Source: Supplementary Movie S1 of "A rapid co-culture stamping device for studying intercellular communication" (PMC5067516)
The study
The authors built a PDMS microfluidic stamp that rests reversibly on a culture dish. Two cell suspensions, pipetted into two inlets, fill alternating dead-end channels. After about 4 h for attachment, the stamp is peeled off, leaving interlaced stripes of two cell types under shared medium.

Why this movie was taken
To follow mouse cardiac-derived mesenchymal stem cells (SC) and mouse aortic endothelial cells (EC, from a p53-deficient mouse) living side by side. Single-panel, greyscale transmitted-light time-lapse; no fluorescence colour is shown, although the SC carry EGFP. SC are in the even-numbered rows and EC in the others; the counting direction is not stated. The first frame shows the stamp's channel walls, with cells inside the channels; the walls are absent from the last frame. Imaging was paused for peeling. No clock is printed; the methods give intervals of 20 or 30 min over 6 or 7 days, and which applies here is unsure. Scale bar 200 µm.

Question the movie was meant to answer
How do the two cell types move and arrange themselves over time when patterned next to each other?

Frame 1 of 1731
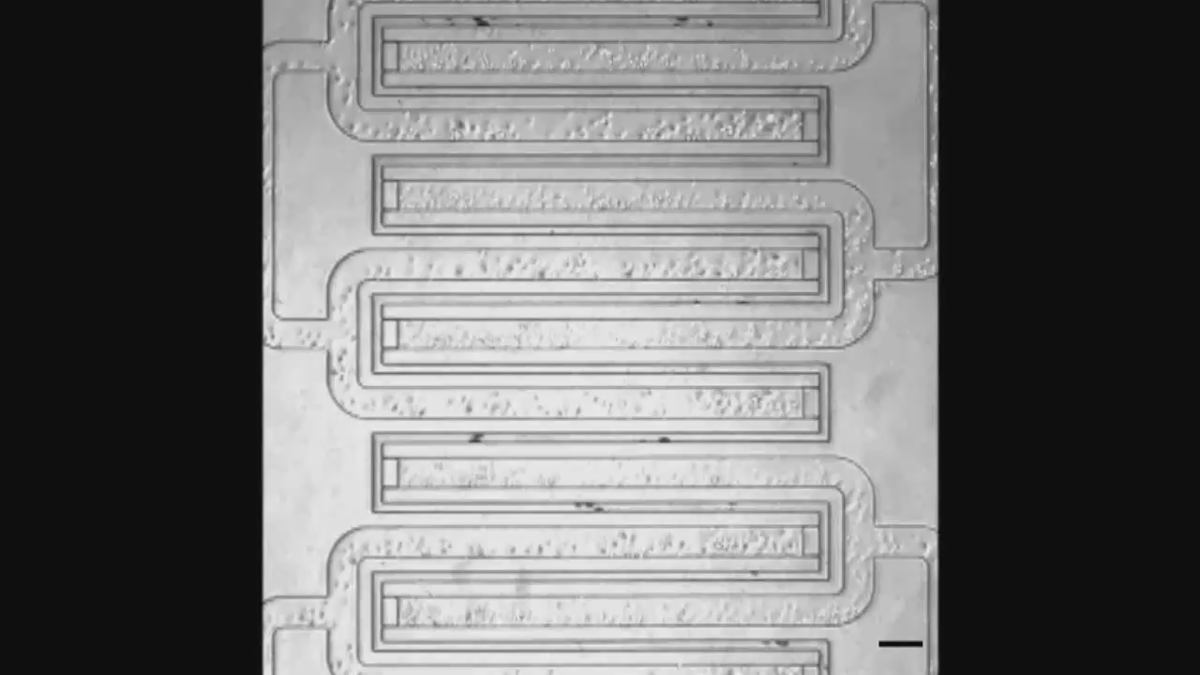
Two cell populations from the mouse cardiovascular system are settling as neighbours: cardiac-derived mesenchymal stem cells (SC) and aortic endothelial cells (EC), each confined by PDMS walls to alternate dead-end channels. In culture, both adhere through integrins, spread by actin-driven protrusion, then crawl and divide. Endothelial cells typically join through VE-cadherin into cohesive sheets, whereas mesenchymal cells usually migrate more individually; loss of p53 probably loosens the EC's brakes on proliferation. Removing the stamp will give both populations bare territory to invade and a shared medium for secreted signals, testing whether they advance, mix or hold a boundary.

For now the cells are at or near the attachment stage, and the walls keep the populations apart. The channels fed from the right hold a fairly even, dense carpet of small bodies; those fed from the left hold larger, patchier cells crowded near the dead ends, probably carried there during loading. In the authors' companion recording of this same field, the endothelial cells chosen for tracking all start in the right-fed rows, so the small cells are EC and the larger left-fed cells are SC, which also puts SC in the even rows counted from the top. The intervening strips, roughly 180 µm wide, are essentially cell-free, so later occupation would require migration, aided by proliferation.

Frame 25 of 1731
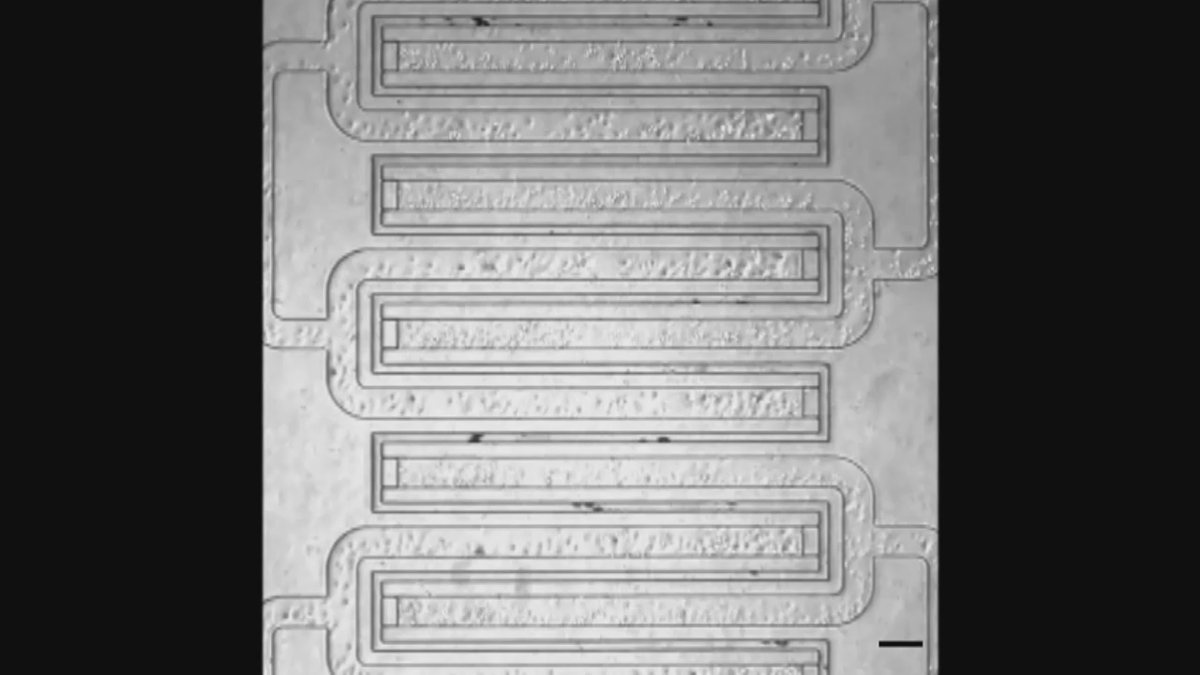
The SC, fed from the left, are now settling onto the dish and spreading: many of their compact, high-contrast bodies have become broader, irregular or slightly elongated, and gaps between them have narrowed. This happens gradually, with no abrupt shift as fluid flow would cause. Underneath, integrin contacts are probably maturing while Rac- and Arp2/3-driven actin protrusion flattens each cell; flatter cells bend transmitted light less, so their relief softens. Spreading and short-range crawling could explain the fuller coverage without division, and I cannot identify any mitoses at this scale.

The EC change less: most remain small, bead-like bodies that shift a little but do not flatten, so they are probably slower than the SC to turn first contact into firm, spread adhesion. The dense SC clusters near the dead ends persist, suggesting that cells there are crowded or anchored by neighbours. Neither population has clearly crossed the walls, so the stripes still reflect confinement rather than any sorting between SC and EC.

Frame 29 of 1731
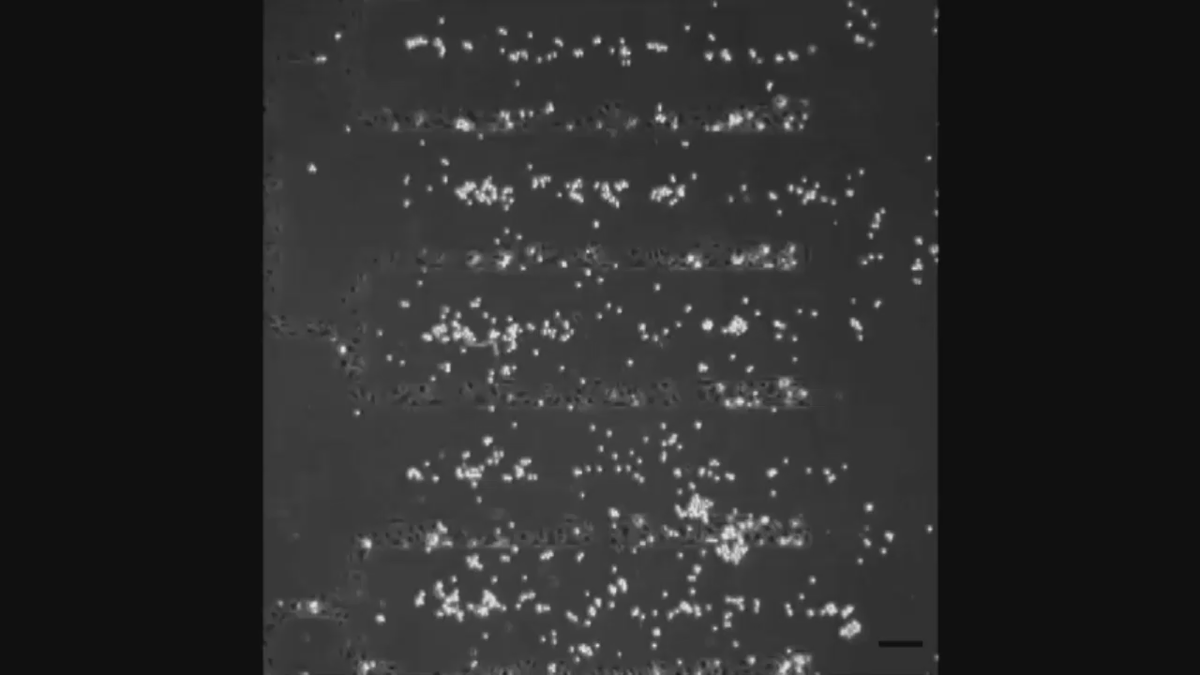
The stamp has been peeled off, exposing a sharp difference in adhesion between the two populations. The SC still hold continuous stripes of flattened, dark bodies, indicating that many had built integrin contacts strong enough to survive peeling. The EC are mostly rounded and bright, in clumps or singly; their stripes have become sparse and broken, and round cells lie scattered over the formerly bare strips and on top of the SC rows. Peeling and the medium flow it causes probably tore loose weakly anchored EC and redeposited some; such abrupt scattering across an imaging pause is not migration. The clumps may be held by cell–cell contacts, but whether these cells are alive cannot be judged. The optics now look like phase contrast, so brightness cannot be compared with earlier frames.

This fits the slower spreading of the EC inside the channels. A bent, non-cellular-looking filament, about 15 µm thick, also lies among the EC of one row; it is probably a fibre or strand of debris exposed or dropped during peeling, and not a structure built by the cells.

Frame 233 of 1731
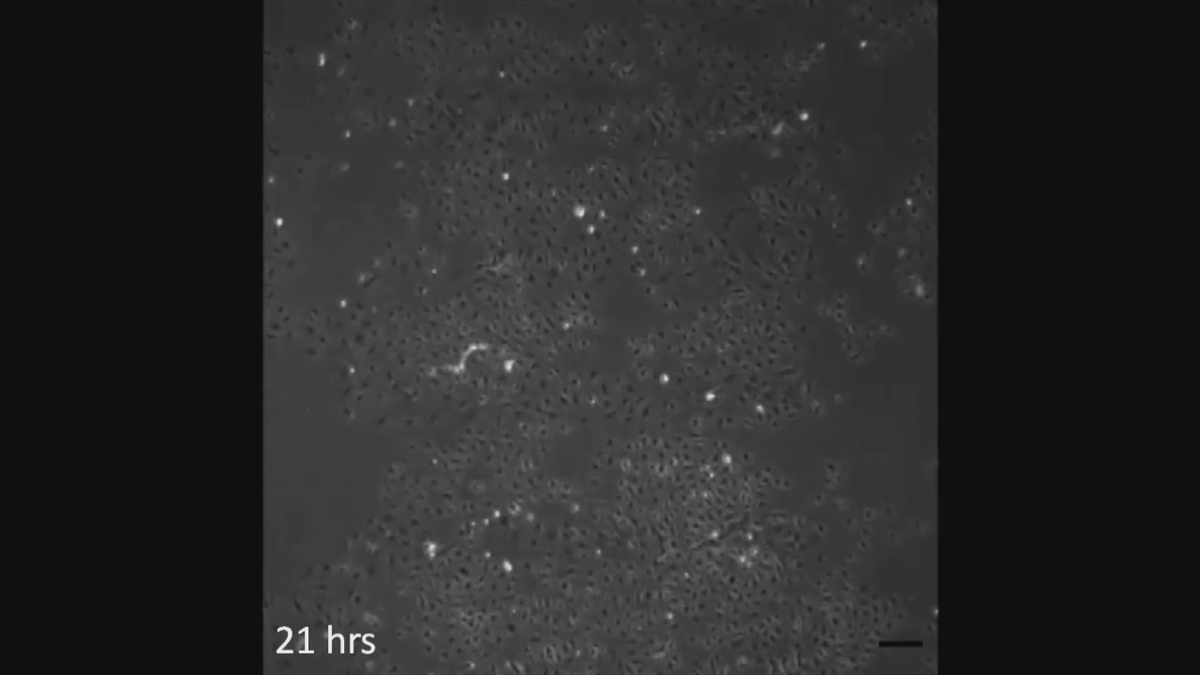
The rounded EC have reattached and flattened, so most were alive, settling what I left open: peeling left them poorly anchored rather than killing them. By the printed clock they were still mostly round at 6 h, were spreading by 9 h, and had mostly flattened by 12 h. This fast phase is probably integrin engagement followed by actin-driven spreading. The large clumps flattened last, from their rims outward, into dense islands, as expected when adhesion to the dish starts to outcompete cell–cell cohesion. As the EC around it spread, they pulled the loose filament from its bent shape into a curved one, and from about 12 h it lies nearly still among them.

From 12 to 21 h, change is slower: cells from both populations move into the bare strips, EC islands merge with the SC stripes, and only scattered gaps remain. The SC disperse as separate, often elongated bodies, while the EC islands stay packed, as expected for mesenchymal and endothelial cells. Spreading and migration probably explain most of the coverage; division may contribute, but I cannot tell mitotic cells from dead or unattached ones among the few still round. No sharp boundary between populations is visible.

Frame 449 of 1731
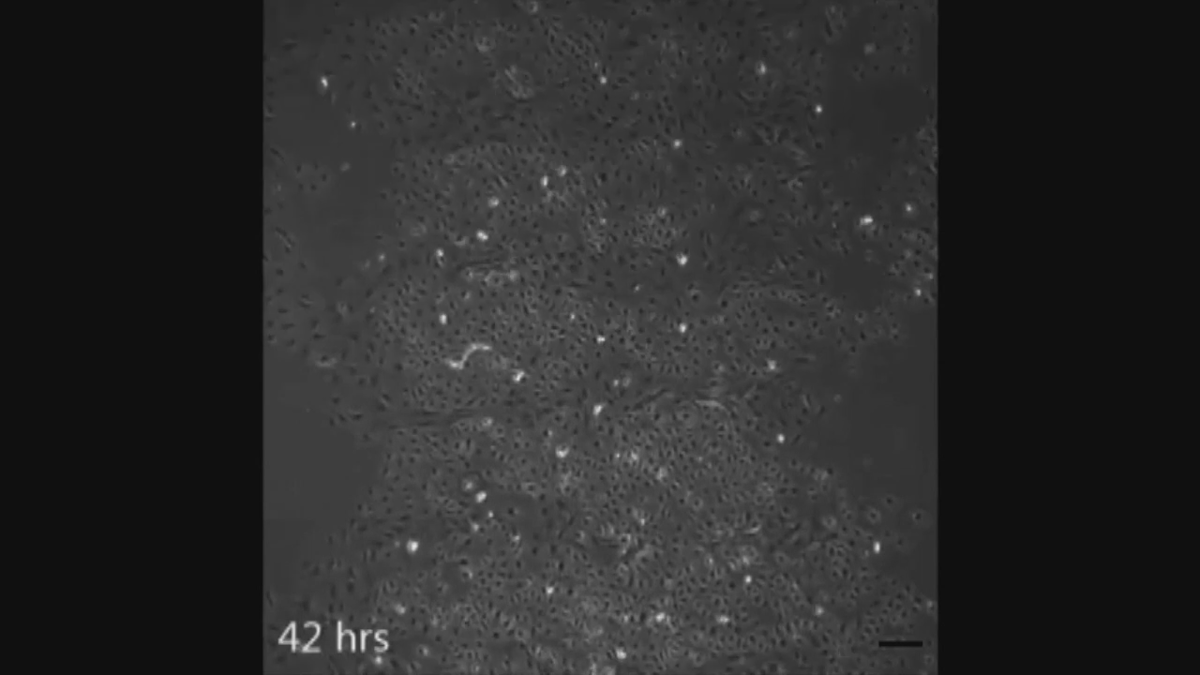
The populations have closed most of the gaps between them and are now packing and sorting into domains. By about 36 h the interior is nearly continuous. Compact cells then form dense cobblestone patches, separated by narrow bands of elongated cells lying parallel to the original stripes, clearest across the middle at 39–42 h. That band lies along a row seeded with SC, so the boundary I could not see at 21 h is now emerging as EC sheets on either side of an SC band. Cadherin-based cohesion probably holds the EC patches together, while the less cohesive SC are squeezed and aligned between them.

Division now probably contributes: nuclei in the seeded area become roughly a third denser between 21 and 42 h while the outer margins advance only modestly, so spreading alone does not explain the filling. Bright rounded cells keep appearing at new sites, most numerous around 30–36 h, then fewer by 39 h, and most last under about 2 h. Many are probably mitotic, and p53 loss may favour EC cycling, but some could be dying or loosely attached.

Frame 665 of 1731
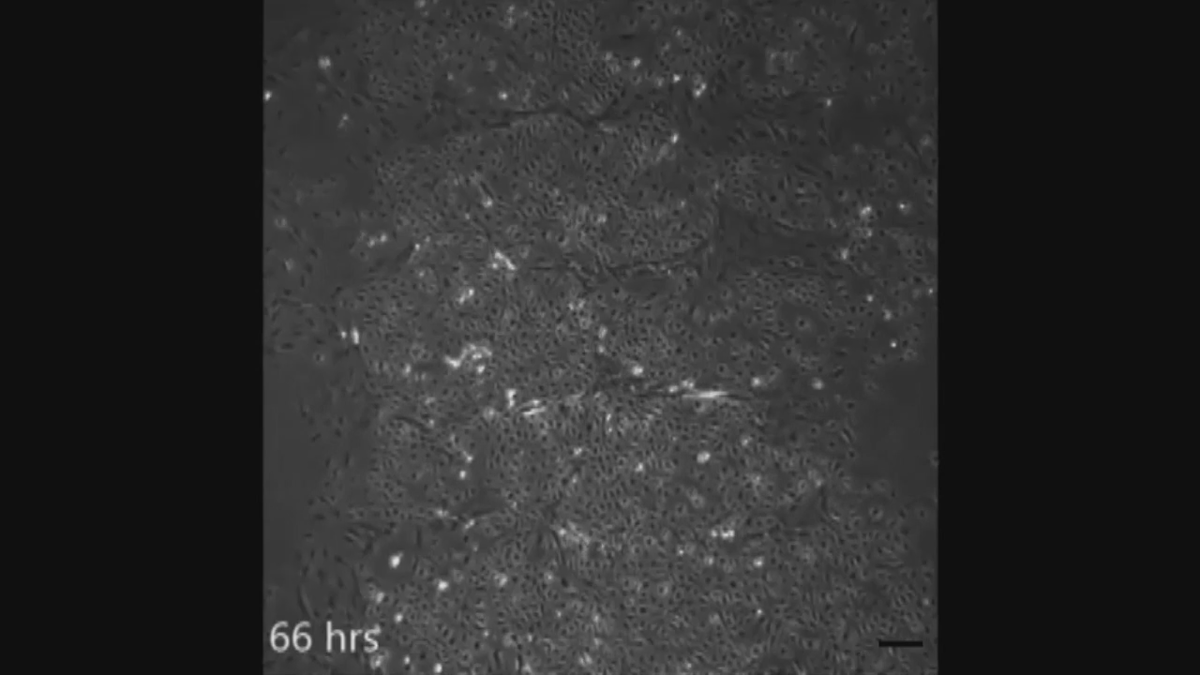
The EC sheets are squeezing the elongated SC into thin cords. At 42 h one loose band was clear across the middle; by 54–57 h it has tightened into a narrow line as cobblestone sheets close in on both sides, and similar lines emerge below and above it, distinct by 60–66 h. They run parallel to the stripes about 650 µm apart, the repeat of one seeded population, and each lies on or near a row seeded with SC, so they are compressed SC rows rather than random crowding. In a companion field, EGFP likewise marks elongated SC between cobblestone sheets.

Probably, proliferating EC push outward while the SC align and pull together by actomyosin contraction; bright segments along the cords suggest cells heaping up or thickening. At the open left margin, where the SC feed channel ran and nothing confines them, elongated cells instead spread loosely onto bare dish.

Most rounded cells come and go, some in close pairs, consistent with division. One at lower left stays bright throughout, more like a dead or loosely attached cell.

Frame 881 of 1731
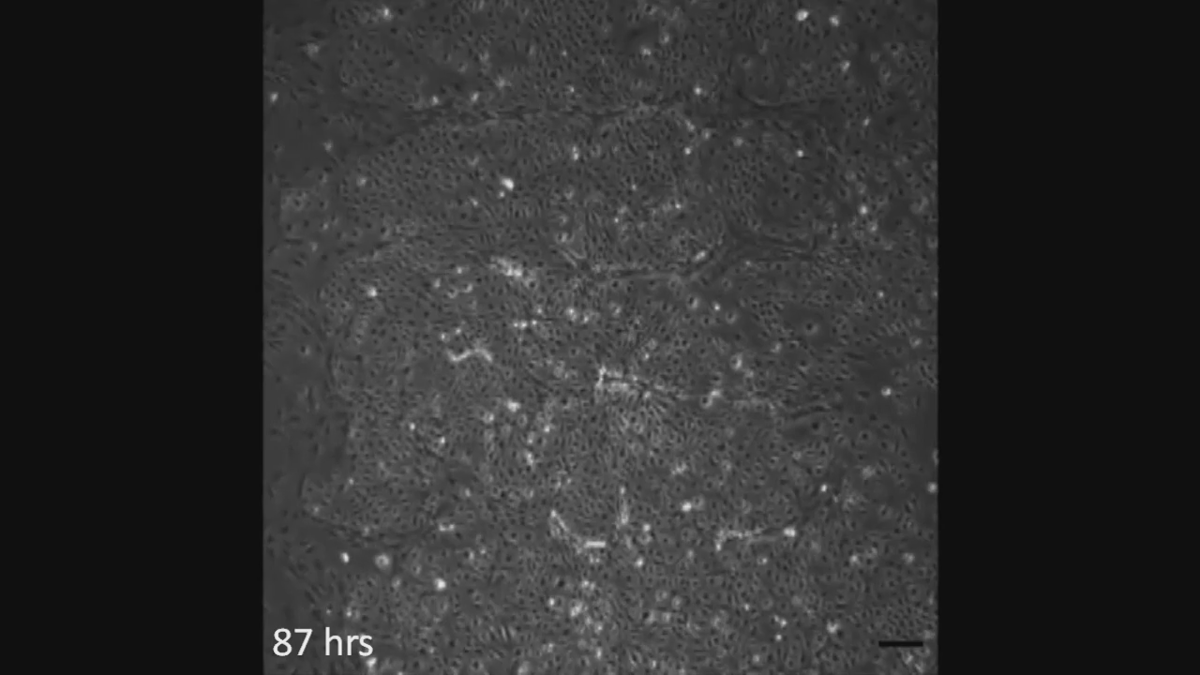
The EC have almost run out of bare dish, and pressure within the sheet is probably now being relieved by tightening, breaking and piling up. The sheets push outward into the sparse left margin, where a rounded sheet front is outlined by 84 h, and cells fill much of the open right margin. A loose wedge of elongated cells on the right narrows into a line continuous with the second cord, so squeezing continues there. The central cord does the opposite: its left part fades by about 75–78 h and cobblestone cells meet across it, while a thick, branched knot forms nearby by 84–87 h. Cords can therefore rupture and retract, probably under actomyosin tension.

A bright ridge that appears low in the culture by 69 h, and sharpens in place, lies along the lowest complete SC row. Its persistence argues against mitosis and its position suggests that SC are bundling or stacking there as the EC close in, though stacked EC cannot be excluded. The fixed wavy line among the EC is different: it is the filament present since peeling. Many single round cells still turn over, consistent with continued division, but a few stay bright and stationary, more like dead or loosely attached cells.

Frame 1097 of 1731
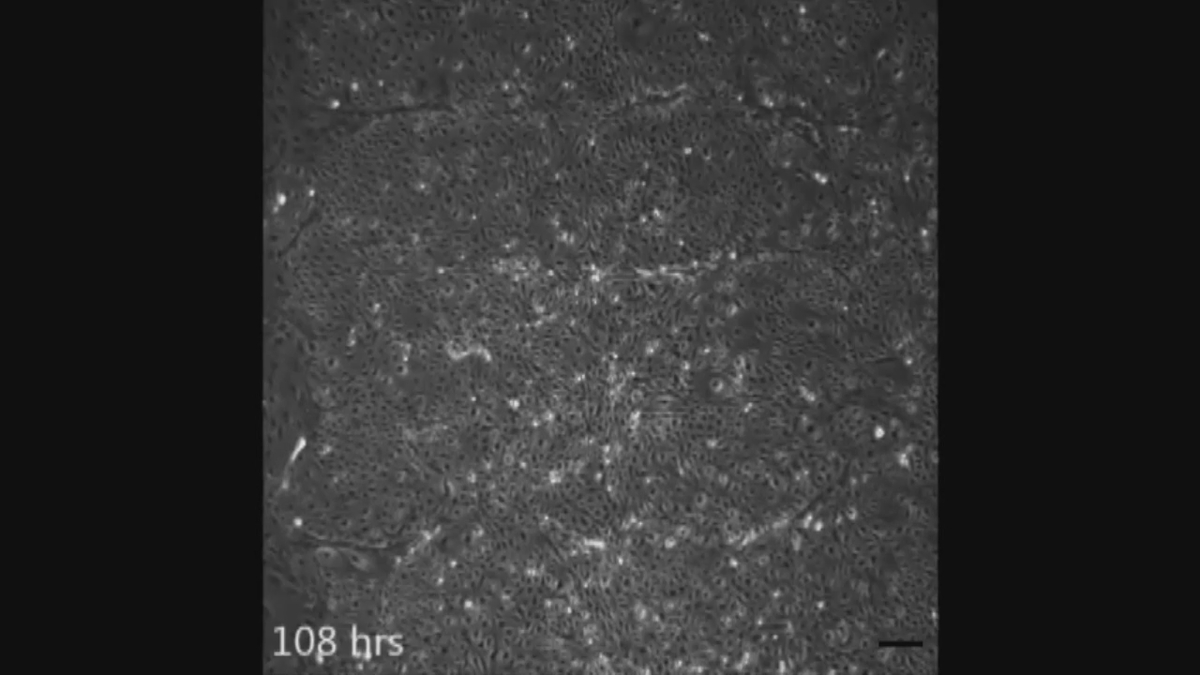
The confluent layer is now remodelling its internal boundaries more than filling space. The central knot peaks around 90 h, loosens by 93–96 h and by 102–108 h has dissolved into diffuse, crowded cells. I read that knot as the outcome of rupture and retraction, but it was only a temporary pile-up. Its cells probably crawled back into the surrounding layer as tension fell, though some could have died. The uppermost cord breaks into separate pieces with cobblestone cells bridging the gaps, while the second stays largely continuous, so cord stability varies locally.

At the left margin, the EC sheets keep advancing, by roughly 130–300 µm depending on the place. Between two sheet fronts, the loose left end of the lowest complete SC row, already outlined at 87 h, tightens into a short cord beside unusually large, flat cells. This repeats the squeezing seen earlier in the interior.

Round cells still turn over within the crowded layer, consistent with weak contact inhibition after p53 loss, but more of them now persist for hours, and division and death cannot be separated here.

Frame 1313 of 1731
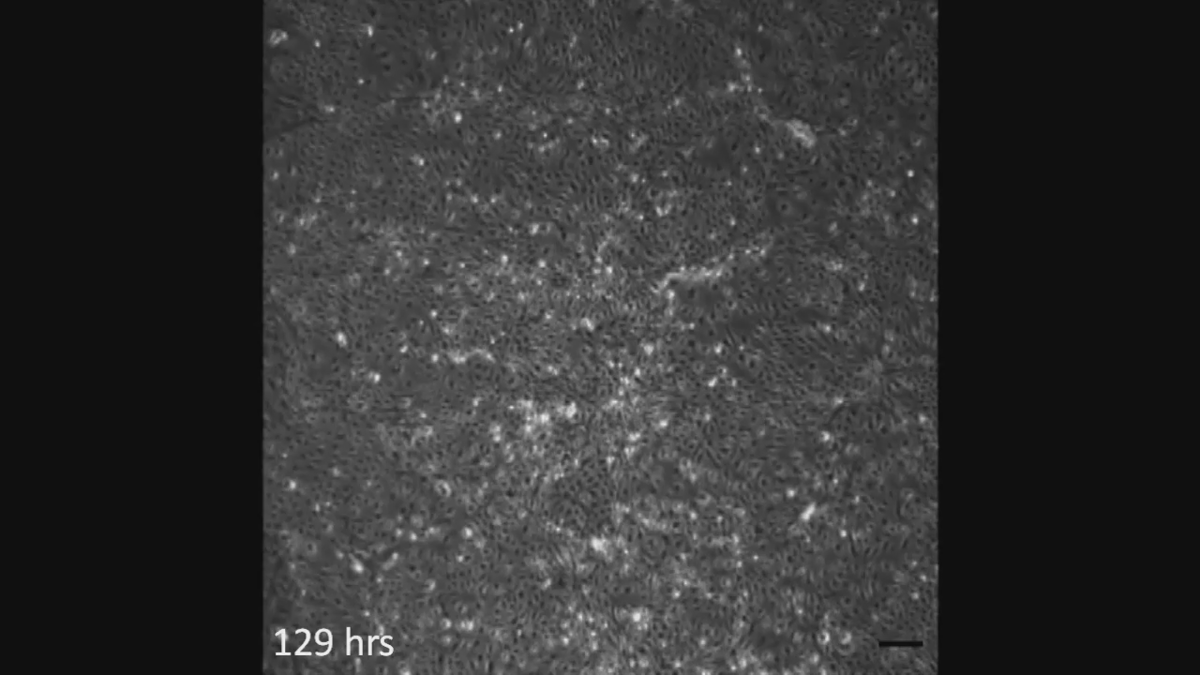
The monolayer is erasing its stripe-aligned boundaries while crowding shifts to a few local sites. Compact cells fill the last sparse left margin, absorbing its large flat cells, and the short lower-left cord breaks into beaded remnants by about 126 h. The uppermost cord dissolves into scattered remnants. The second, continuous at 108 h, loses its left part; its right part shortens and tilts into a thick ridge by 120 h, probably as actomyosin tension gathers its cells once an anchoring end fails. The cords were therefore transient, not lasting barriers. Their SC may have dispersed, been overgrown or died. In a companion, more sparsely seeded field, EGFP-labelled SC still occupy cords and flat patches at 126 h, so wholesale death is not the expected outcome, but their fate in this crowded field is not shown.

Near the centre, bright rounded cells gather from about 114 h into a patch that stays for many hours, too long for individual mitoses. Continued division in a full layer probably drives stacking, extrusion or death there.

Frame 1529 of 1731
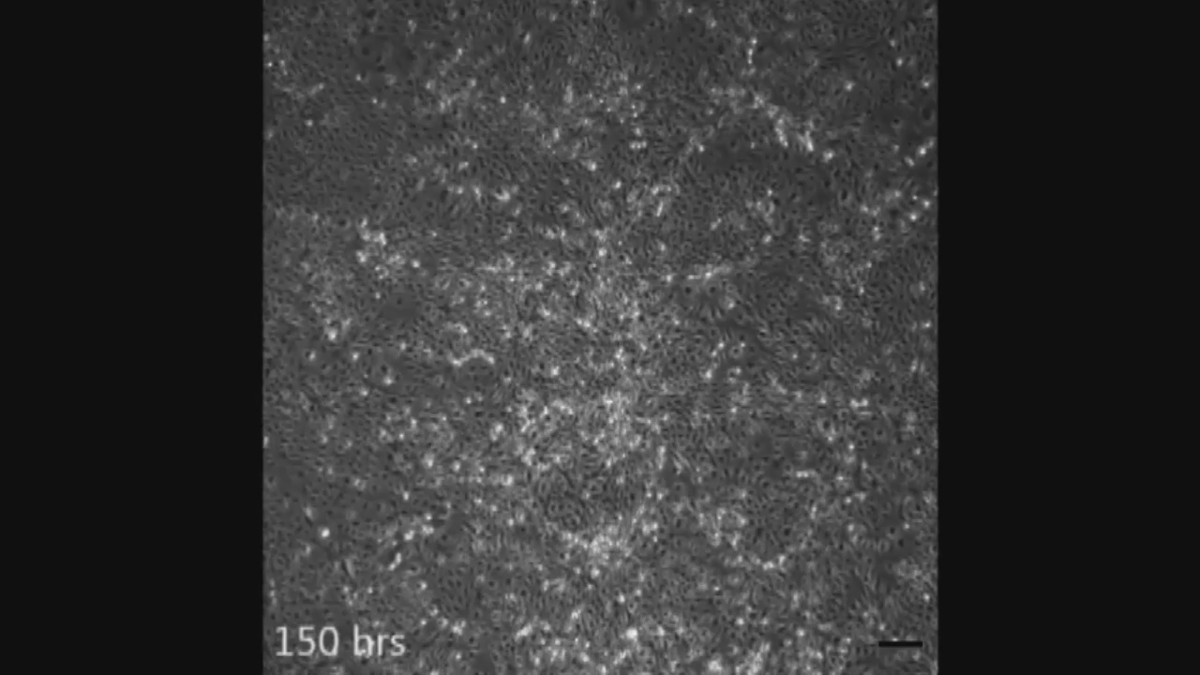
The full layer is moving its crowding from place to place rather than settling into an even sheet. The patch of bright cells near the centre draws out into an oblique band by about 135–141 h, holds until 147 h, then spreads into diffuse, thickened texture by 150 h. Just below it, from about 144 h, a cobblestone island becomes outlined by bright, crowded cells. Probably, continued division compresses cells where neighbouring domains push together, and some stack or round up there; extrusion and death are also possible.

Older ridges are mostly breaking down. The thick remnant of the second cord thins to a beaded line by 141 h and to short pieces by 147–150 h, and the compact upper-right cluster loosens into a beaded row, probably as tension falls and cells disperse. No continuous stripe-wide boundary is present at 150 h, but whether the SC have mixed with the EC or been overgrown remains unresolved without EGFP.

